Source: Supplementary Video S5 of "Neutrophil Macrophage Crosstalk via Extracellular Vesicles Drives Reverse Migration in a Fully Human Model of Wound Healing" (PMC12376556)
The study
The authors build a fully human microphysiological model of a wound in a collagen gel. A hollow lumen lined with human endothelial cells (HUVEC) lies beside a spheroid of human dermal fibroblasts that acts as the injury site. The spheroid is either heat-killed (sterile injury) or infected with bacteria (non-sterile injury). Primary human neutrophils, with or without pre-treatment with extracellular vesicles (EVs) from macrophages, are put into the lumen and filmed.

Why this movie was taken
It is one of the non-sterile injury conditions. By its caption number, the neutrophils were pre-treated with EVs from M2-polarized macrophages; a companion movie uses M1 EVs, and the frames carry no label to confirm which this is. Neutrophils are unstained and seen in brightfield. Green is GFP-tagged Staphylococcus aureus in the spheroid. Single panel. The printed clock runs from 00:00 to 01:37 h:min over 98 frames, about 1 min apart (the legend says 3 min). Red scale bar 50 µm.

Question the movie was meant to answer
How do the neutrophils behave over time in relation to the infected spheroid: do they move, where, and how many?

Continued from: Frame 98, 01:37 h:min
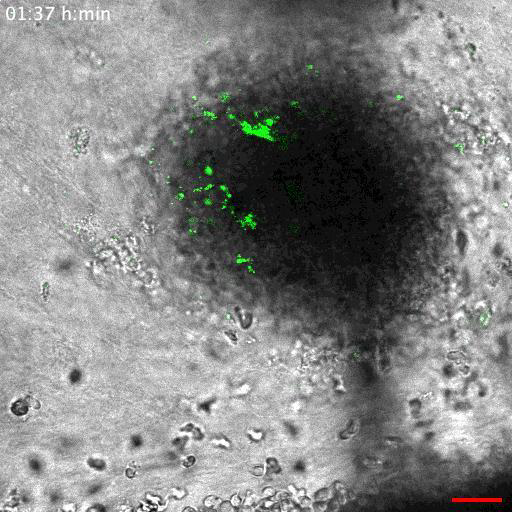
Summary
In this infected human tissue model, neutrophils leave an endothelium-lined lumen and crawl through collagen toward a fibroblast spheroid carrying GFP-*S. aureus*. Bacterial products and host chemokines probably guide them, while actin-driven fronts and contractile rears move them. At 00:00 about a dozen neutrophils were already in the gel. One scout reached the spheroid by about 00:20. From 00:20 to 00:33 many others forked, turned or reversed, one of them after touching the rim. Single arrivals became clearer from 00:44, at the foot, at a granular clump and on the far flank, where one cell stayed nearly 20 minutes. Later neutrophils repeatedly reached the foot, paused and left; from 01:11 others came to bacteria on the far flank, one staying about 9 minutes. GFP moved with neutrophils at 01:05-01:11 and again at 01:27-01:35, when a bacterial speck lost about half its signal as GFP left with the cell. By 01:37 the gel held more neutrophils, yet no lasting swarm had formed and the main clusters persisted. Active locomotion was matched by only modest shared guidance and retention.

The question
The movie answers partly. Neutrophils clearly move, and the population spreads from the lumen toward the spheroid. In the open gel, roughly half of the short paths that can be followed make little net progress; among the rest, approaches outnumber retreats about three to one. Roughly a dozen cells in the gel at 00:00 become about two dozen or more by 00:51 and 01:37, counting blurred ones; only a handful are visible at the margin at any time. Arrivals show best at 00:44-00:51, 01:11-01:19, 01:25 and 01:36, departures at 01:02, 01:22 and 01:32. Cells inside the dark core cannot be counted. Typical bursts are 12-17 µm/min by the printed clock, which the M1-EV companion film shares, but a third of that if the legend's 3-minute interval is right. That film starts with far more neutrophils in the gel, so EV effects need matched controls.

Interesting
First, neutrophils repeatedly visit one stationary, weakly GFP-speckled body at the spheroid's foot (about 01:00, 01:10, 01:19 and 01:36), then leave. It may release attractant or lie on a collagen track. The visits are fairly certain, the cause is not. Collagen imaging, viability dye and blocking CXCR2, BLT1 or FPR1 could separate these.

Second, a neutrophil reached a GFP speck beside the dark column at 01:25, and GFP then travelled about 30 µm with it toward the vessel by 01:32 while the speck stayed dimmer. This is probably pick-up of bacteria, with moderate confidence; ingestion is less certain. The GFP vanished by 01:36, through focus change, release or quenching by neutrophil oxidants (PMC9900177). An earlier carrier at 01:05-01:11 is weaker evidence. Membrane-labelled neutrophils, confocal stacks and bacteria with a second, stable fluorophore would test this.

Third, the main bacterial clusters barely change over 97 minutes, although *S. aureus* in rich medium can double in about 30 minutes. Their area rises by about a fifth in the first 50 minutes, but the whole image brightens similarly, then both level off. Growth may be restrained by fibroblasts, nutrients or any antibiotic present, or balanced by killing. The stability is fairly certain in this plane. Colony counts, division reporters and neutrophil-free controls would help.

